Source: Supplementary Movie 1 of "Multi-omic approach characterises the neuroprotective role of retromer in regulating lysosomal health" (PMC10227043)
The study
The authors remove VPS35, a core part of the Retromer protein-sorting complex, from human H4 neuroglioma cells. They compare these knockout cells with wild-type and rescued cells, using proteomics, RNA sequencing and microscopy, to learn how Retromer affects lysosomes.

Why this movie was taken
It is the wild-type reference for live imaging of lysosomes and autolysosomes; no gene is knocked out here. The H4 cells were co-transfected with LAMP1-GFP (green, membrane of late endosomes and lysosomes) and mCherry-LC3 (red, autophagy marker). The paper treats compartments carrying both markers as autolysosomes. This is the wider view with both channels merged, a single panel, on a spinning disk confocal at 37 °C. Live imaging was done either in medium without amino acids and serum or in full medium; which one was used here is not stated. The printed clock (h:mm:ss) runs from 0:00:00 to 0:05:01. The methods give about 2 frames per second. Scale bar 5 µm.

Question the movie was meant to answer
How do compartments carrying LAMP1, LC3 or both behave over five minutes in a wild-type cell, in shape, size, movement and contact with one another?

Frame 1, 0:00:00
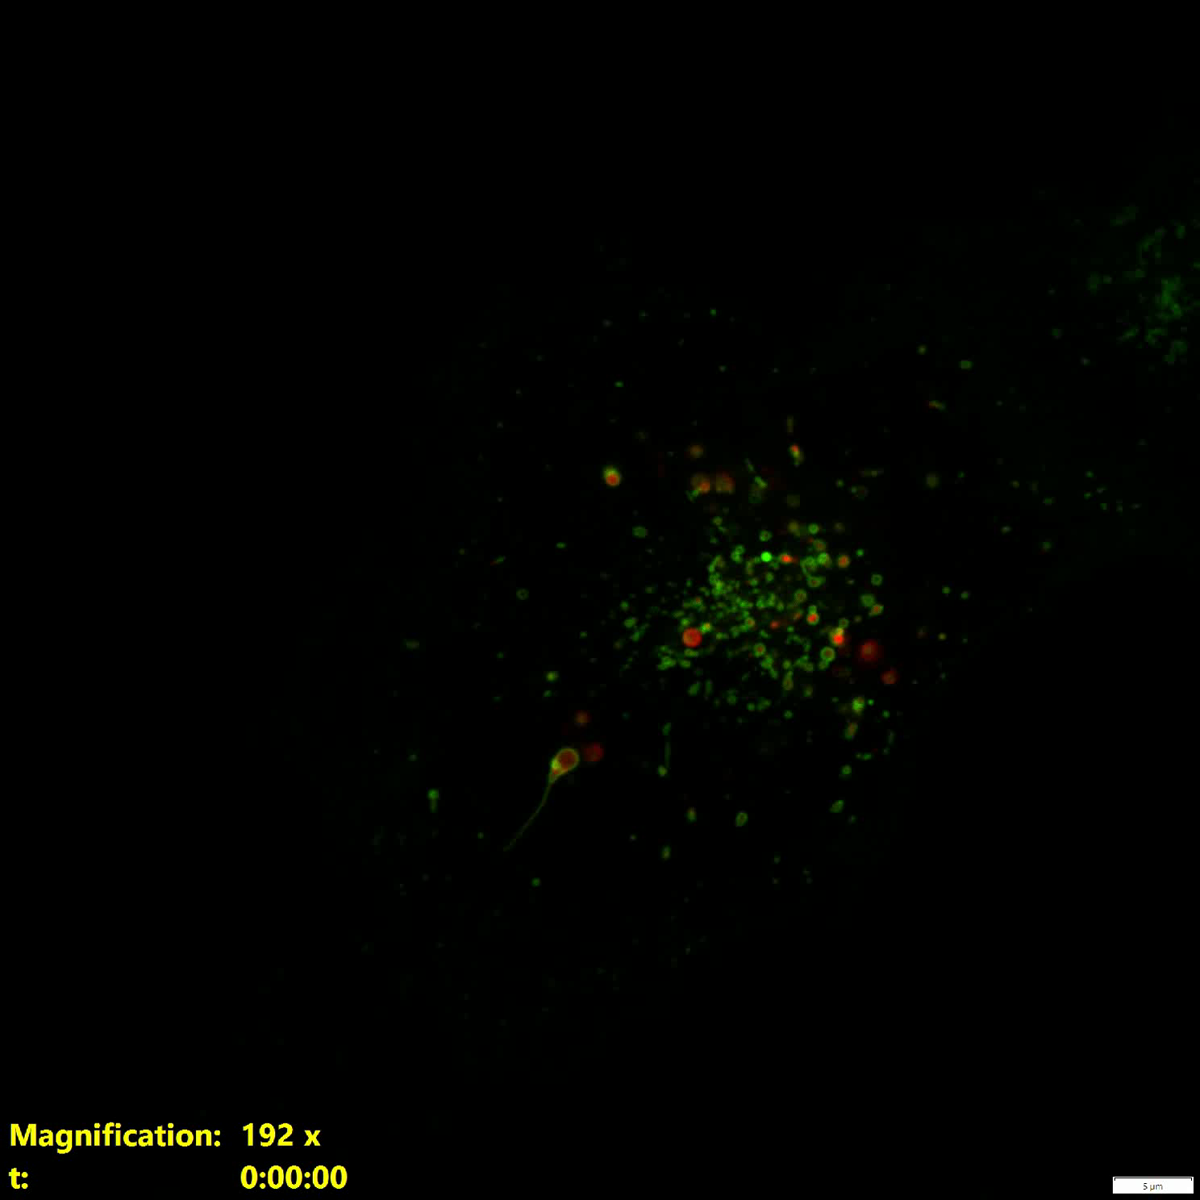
This wild-type H4 cell is running its degradative system, in which autophagosomes enclose cytoplasm and fuse with lysosomes to become autolysosomes. LAMP1-GFP marks the limiting membrane of late endosomes and lysosomes. mCherry-LC3 marks autophagic membranes and, because mCherry tolerates acid and proteases, also lingers inside autolysosomes. Retromer, intact here, recycles membrane proteins out of endosomes; the movie sets the normal baseline for judging VPS35 loss.

Most LAMP1 compartments are small rings, well under 1 µm, crowded into one cluster, probably near the microtubule-organising centre, where dynein gathers lysosomes in other cells. Others are scattered outward, so the population is spread rather than fully collapsed inward. That alone cannot reveal whether the cell is starved.

Autophagy has already delivered cargo: several larger bodies have an LC3-filled lumen inside a LAMP1 rim. A few LC3 bodies lack a clear rim and could be unfused autophagosomes, or autolysosomes whose rim is faint or out of focus. Away from the cluster, one autolysosome about 1.5 µm wide extends a LAMP1 tubule some 5–6 µm long, with little LC3 in it. This resembles autophagic lysosome reformation, in which tubules recover lysosomal membrane, but a motor pulling on the membrane would look the same; later frames must show whether it retracts or breaks.

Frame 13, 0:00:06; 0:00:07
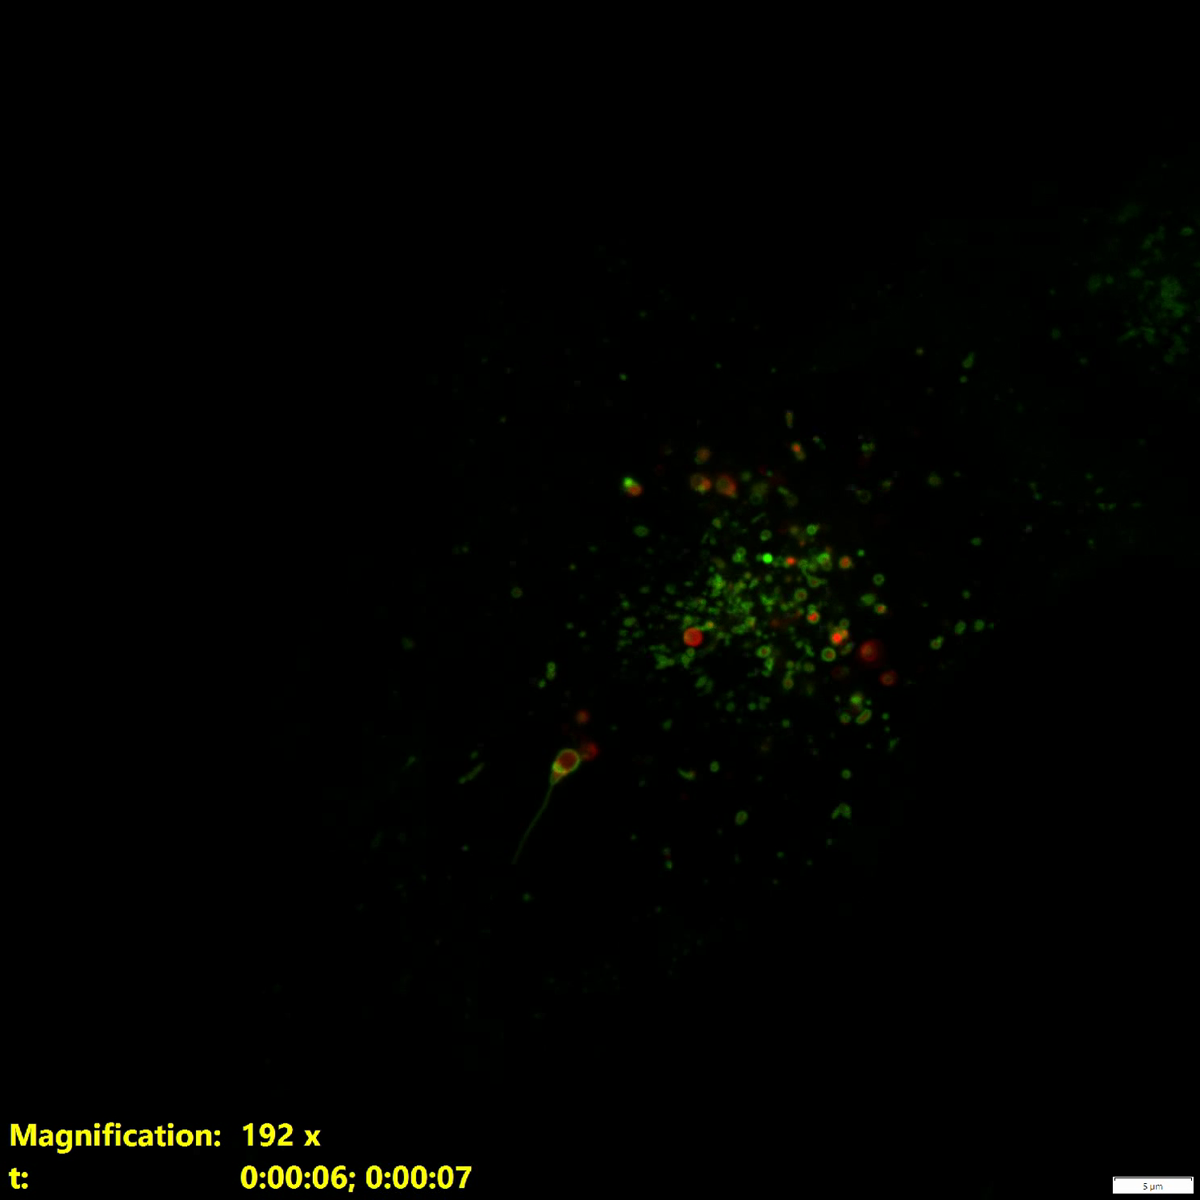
The cell is moving some degradative compartments while holding others in place, a mix that suggests selective motor engagement rather than drift of the whole cell. One autolysosome at the outer edge of the cluster travels about 1.3 µm inward in roughly six seconds, with its LC3-filled body leading and its LAMP1-rich cap behind. In the periphery, a LAMP1 compartment stretches out and moves inward at roughly 0.4 µm/s. Both fit dynein pulling along microtubules, though neither motor nor track is labelled. The large LC3 bodies in and beside the cluster barely move, so they are probably tethered, crowded or without engaged motors.

The autolysosomal LAMP1 tubule persists at about 5–6 µm. Its free end swings by around a micrometre late in the interval, without breaking or retracting, so reformation and motor pulling both remain possible. The neighbouring LC3 body shifts up against this autolysosome but keeps its own outline: apparent contact, not evidence of fusion.

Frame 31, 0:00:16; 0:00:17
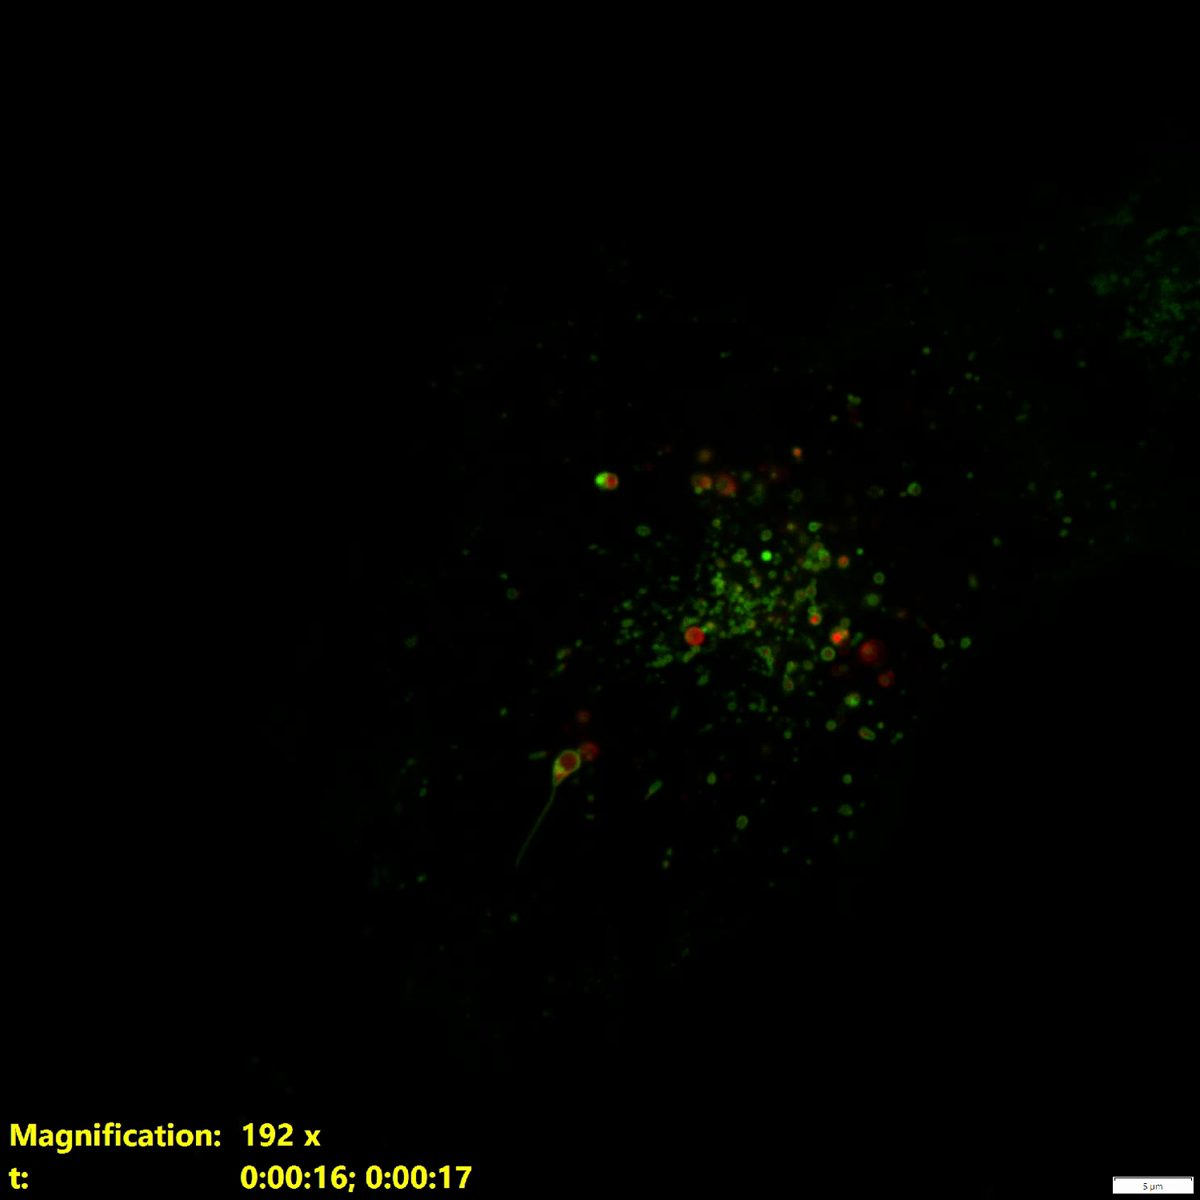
Degradative compartments in this wild-type cell can reverse direction. The autolysosome at the outer edge of the cluster, which had moved inward, now backs outward by about 1.5 µm in ten seconds, with its LAMP1-rich cap leading and its LC3-filled body trailing. The cap faces outward during both runs, so the autolysosome probably shuttles on one track as kinesin and dynein alternate, though neither motor is labelled. At the end the pair swings into line without separating, consistent with firm attachment but not proof of one shared lumen.

An elongated LAMP1 compartment arrives beside the tubulated autolysosome, probably the one that lay peripherally before; contact is possible, but no fusion is visible. The tubule keeps its length and its tip barely shifts, so it is stable over these seconds. The large LC3 bodies stay put. One small LC3 punctum in the cluster fades, more likely by leaving focus than by degradation this fast.

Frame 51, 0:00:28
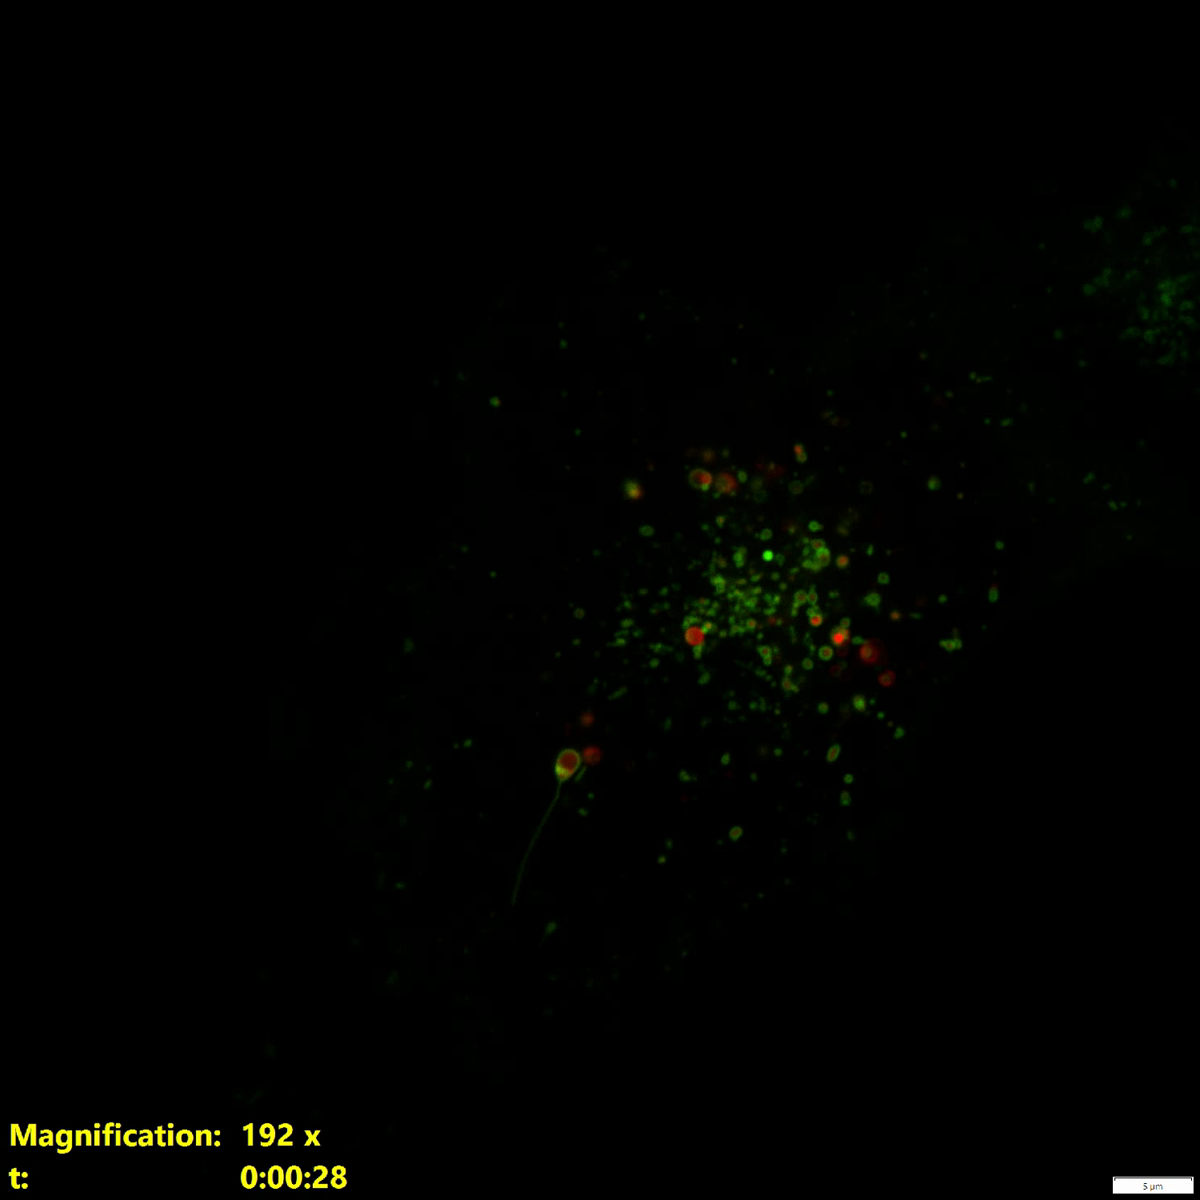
The tubulated autolysosome is now feeding more membrane into its tubule. The LAMP1 tubule lengthens from about 6 to 9 µm in eleven seconds, growing outward at roughly 0.25 µm/s on average, so its earlier stability was only a pause. Meanwhile the autolysosome stays in place and its tapered base becomes rounder, as if the drawn-out neck had flowed into the tubule. LC3 remains in the body, so membrane is extending without visible export of this marker. Kinesin KIF5B drives autolysosome tubulation in other cells [PMC6697732] and probably does so here; without scission, reformation remains unproven.

The shuttling autolysosome reverses again, moving about 1.7 µm inward in short steps. Both markers dim abruptly near 26 s, so it probably left focus rather than lost cargo. The LAMP1 rod that arrived beside the tubulated autolysosome slips past it and is lost by about 20 s. From about 25 s a rod, perhaps the same one, lies on the body's other flank, between it and the adjoining LC3 body. All three keep their own outlines: again contact without evident fusion.

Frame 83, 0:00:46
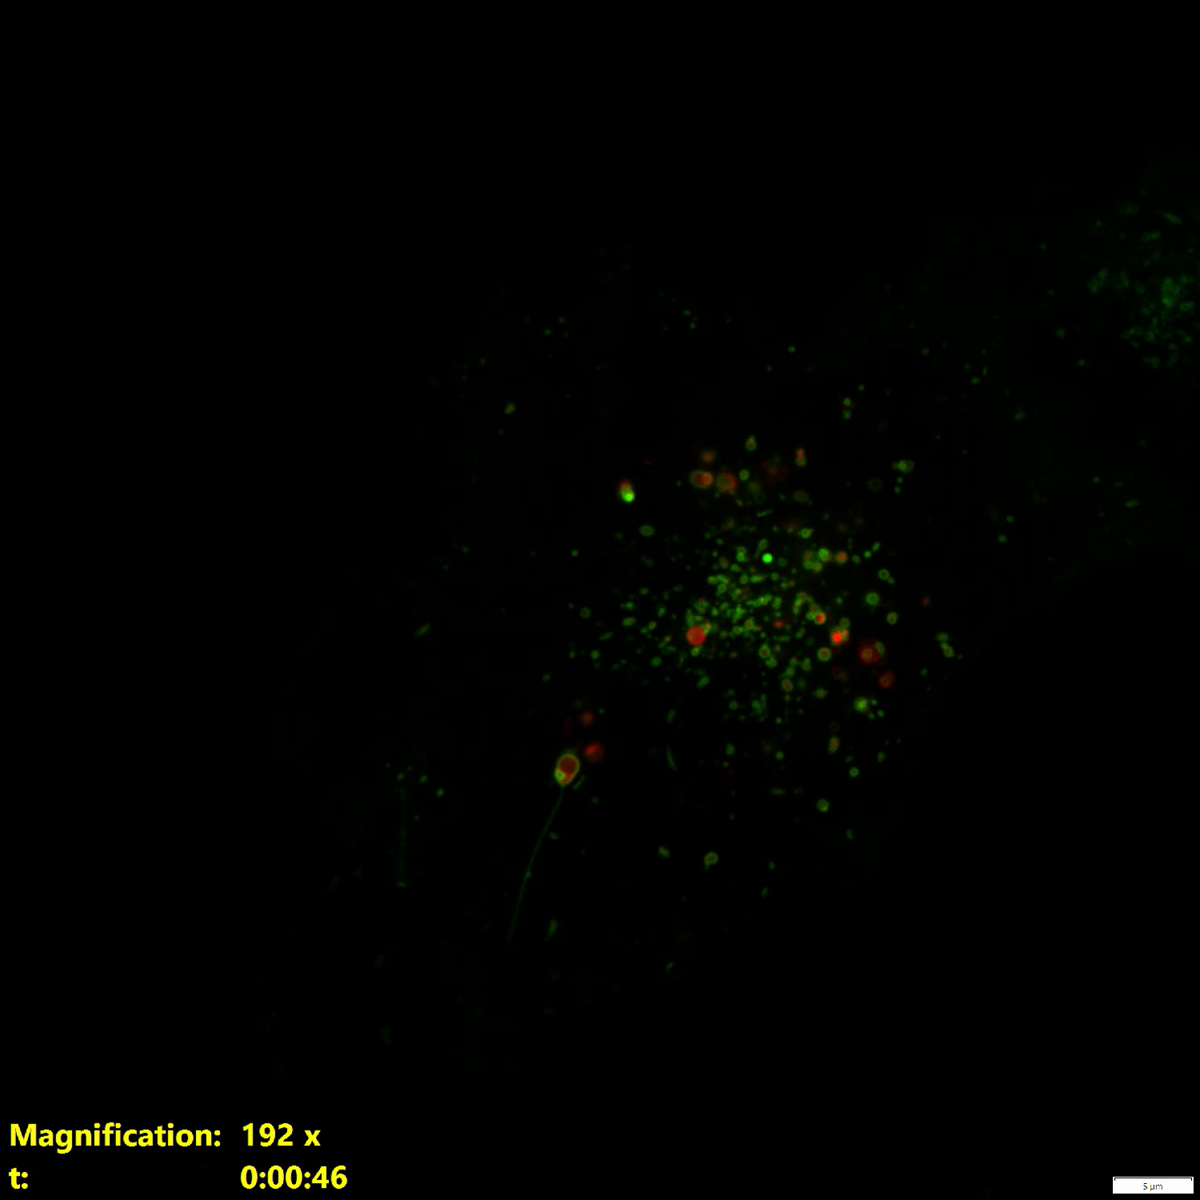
The autolysosome keeps feeding membrane into its LAMP1 tubule, more slowly than before and in bursts. The tubule grows from about 9 to 11 µm, mostly before 34 s, pauses until about 40 s, then advances again. This fits intermittent motor pulling, though membrane tension could also limit growth. The LC3-filled body stays anchored and LC3 is barely detectable in the tubule. By 46 s a small LAMP1 dot sits on the tubule: either a swelling or a vesicle crossing it, and not scission.

A second, fainter LAMP1 tubule without visible LC3 appears in the periphery between about 36 and 38 s. One end meets a LAMP1 dot that was already there. Some 4 µm shows first and about 6 µm by 43 s. It brightens along much of its length almost at once, so it probably entered focus as well as, or rather than, growing. Thin LAMP1 tubules are therefore not confined to one organelle, though whether the dot is the parent is unclear.

The shuttling autolysosome nearly halts, and its LAMP1 cap swings from outward-facing to one side. Both markers recover, supporting focus loss rather than cargo loss. The short LAMP1 rod stays beside the tubulated autolysosome without merging.

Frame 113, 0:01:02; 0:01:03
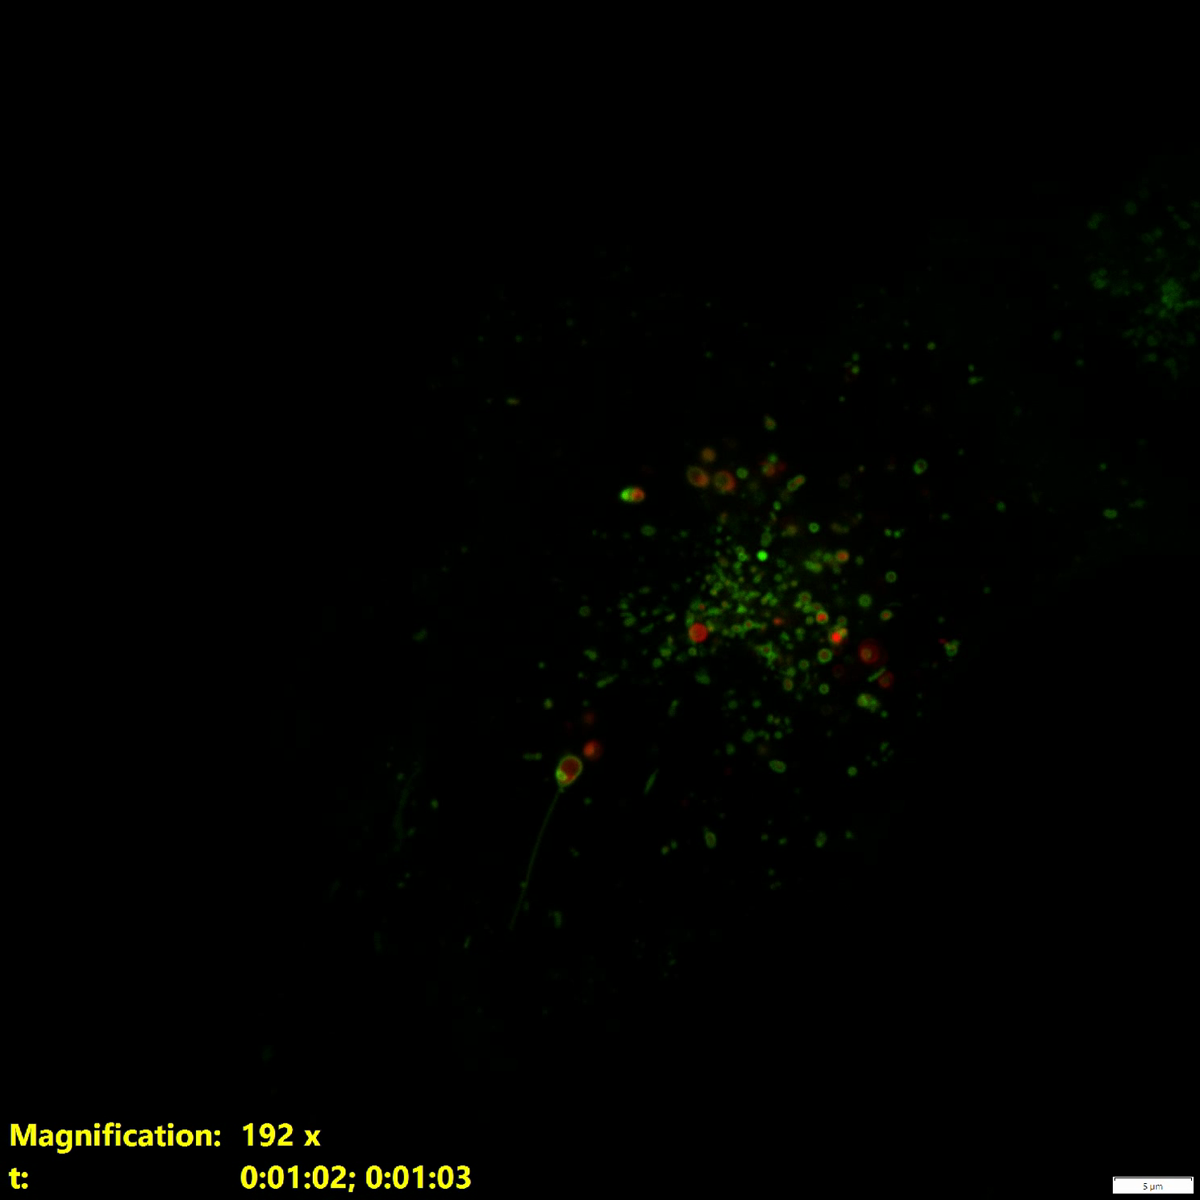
The autolysosome has stopped lengthening its LAMP1 tubule. The tip draws back by about 1 µm between 0:46 and 0:50, then the tubule holds near 10 µm, unbroken, for the rest of the interval. So faint an end could also be slipping from focus. Outward pulling is probably now balanced by membrane tension, or the motors have stalled. Small LAMP1 dots sit on or beside the tubule, and no fragment clearly separates, so reformation remains unproven.

The fainter peripheral tubule bends and its end parts from the LAMP1 dot it had reached; retraction, scission or focus loss could each explain this.

The shuttling autolysosome pivots almost in place. Its LAMP1-rich cap swings toward the cluster, then back to face outward, while staying joined to the LC3-filled body. This fits competing or weakly engaged motors and weakens my idea of travel along a single track.

Rod-shaped LAMP1 compartments keep moving between the anchored LC3 bodies. One lies against an LC3 body near the end, without visible fusion.

